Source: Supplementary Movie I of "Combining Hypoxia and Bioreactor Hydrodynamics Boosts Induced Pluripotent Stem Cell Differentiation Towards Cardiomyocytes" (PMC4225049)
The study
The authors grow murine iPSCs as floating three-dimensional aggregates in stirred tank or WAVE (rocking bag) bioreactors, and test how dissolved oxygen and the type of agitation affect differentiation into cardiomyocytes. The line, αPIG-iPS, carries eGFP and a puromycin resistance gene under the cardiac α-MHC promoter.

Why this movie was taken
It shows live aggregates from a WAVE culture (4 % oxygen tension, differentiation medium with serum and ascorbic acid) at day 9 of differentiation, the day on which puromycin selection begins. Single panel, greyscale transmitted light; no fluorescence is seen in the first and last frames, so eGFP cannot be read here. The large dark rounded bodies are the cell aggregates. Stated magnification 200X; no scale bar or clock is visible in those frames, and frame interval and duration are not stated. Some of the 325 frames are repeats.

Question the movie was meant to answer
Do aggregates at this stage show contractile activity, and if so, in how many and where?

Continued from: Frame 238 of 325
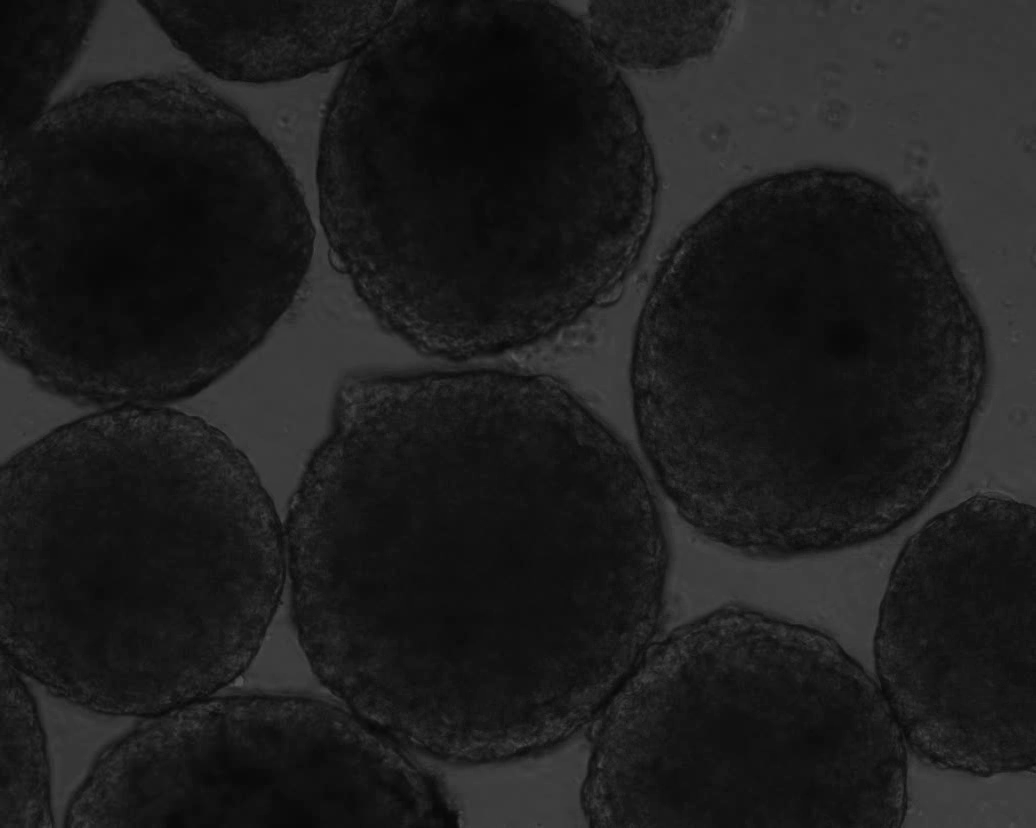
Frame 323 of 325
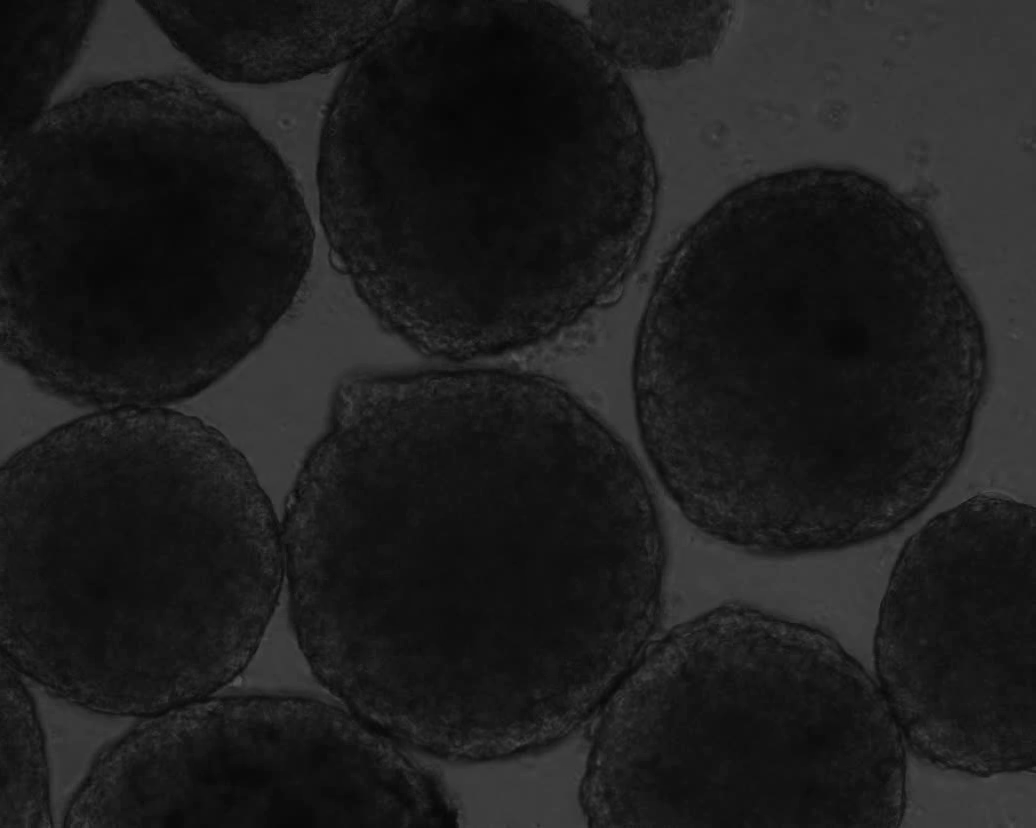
The aggregates keep beating to the end of the movie, with no lasting change in the tissue. Compared with the previous frame, the central aggregate and the small left spheroid lie farther from the large right one, and the right one's inner border has moved the opposite way. This is recoil: all three were in or near a beat at frame 238 and have since relaxed. Debris in the open medium holds its place, so stage drift does not explain it.

Further beats follow. The large right aggregate repeats at about frames 270 and 306, and the central one, moving with the aggregate below, at about 277 and 316. The central upper aggregate twitches near frame 254 but not again until about 314, a pause of 60 frames, and the one at the upper field edge pauses similarly between about frames 260 and 318. Both pauses are about one and a half times those aggregates' usual intervals, as if a beat had failed or been delayed. Between about frames 285 and 300 nearly every aggregate rests at once, which needs no shared signal, because the resumed beats start at different times and the right aggregate's interval hardly changes.

At the last frame the aggregate at the upper field edge is still relaxing. The muscle patches continue to deform the tissue to a similar extent, and adhesion holds.

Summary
These aggregates behave as separate small muscle-containing tissues, each beating to its own rhythm. Cardiomyocyte patches probably depolarise spontaneously, shorten together and tug on attached cells, which then recoil; the mechanism comes from other work, and the movie shows only the deformation. Each beat rises within a few frames, holds briefly and reverses. The large right aggregate beats nine times at 34 to 36 frame intervals, its lower border pushing out by a little over 1 % of its diameter each time. Typical intervals elsewhere run from 26 frames (far right) through 32 (lower-left corner), 33 (upper-left corner) and about 40 (central) to 60 (lower right). The central aggregate is also lifted by contractions of the aggregate below near frames 136, 176 and 213. A gradual refocus around frames 100 to 150 sharpens the rims but does not produce these brief, reversible movements. Sizes, contacts and borders persist to frame 323, so cell adhesion withstood the movement.

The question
Answered for this field. Contractile activity is present in all twelve visible aggregates: each shows repeated, reversible deformation at times its neighbours do not share. The evidence is strongest for the large right, far-right, lower-left corner, upper field edge, central and bottom aggregates. It is weaker for the small left spheroid (about six beats of its own, near frames 18, 57, 111, 164, 219 and 276) and for the upper-left aggregate, because touching neighbours also push them. Different intervals and phases, with debris staying in place, rule out stage movement. Deformation shows at rims and free borders, but the muscle may lie deeper, and transmitted light cannot locate it or give the fraction of cardiomyocytes. With no clock I cannot give beats per minute, and one field does not give the proportion for the whole culture. For comparison, 59 % of mouse iPSC embryoid bodies had beating areas at day 14 in another study under normal oxygen (PMC3827186); line and method differ.

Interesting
1. Touching aggregates are not synchronised. The central aggregate follows the central upper one by roughly 15 to 24 frames for most of the movie, but when the upper one pauses (frames 254 to 314) the central one keeps its 40-frame rhythm, so the lag probably reflects similar intrinsic rates rather than entrainment. In human cardiac spheroids, shared mechanical compression can synchronise pairs (PMC8313529); the loads here may be too weak, or electrical contact absent. I am fairly confident of the independence. Calcium imaging of touching pairs over hours, with and without gentle compression, would test this.

2. Four aggregates (upper field edge, upper-left, central upper and bottom) have beats about 35 to 40 frames apart interrupted by pauses of about 60 to 65, roughly 1.6 times as long, while others are regular. A fixed clock with one blocked beat would give a doubled interval, so delayed or reset pacemaker firing seems likelier; I am moderately sure of the pattern and unsure of the cause. Voltage imaging would separate failed firing from failed conduction.

3. The movements are small and mostly change shape or position. In the study's day 11 movie, after puromycin selection has begun, two eGFP-positive aggregates shrink in projected area by about 6 to 16 % per beat, whereas the right aggregate here hardly changes area. Removing non-muscle cells may let the whole spheroid contract, but maturation or aggregate choice could also explain it. Comparing the same aggregates, with and without selection, and staining for troponin would help.

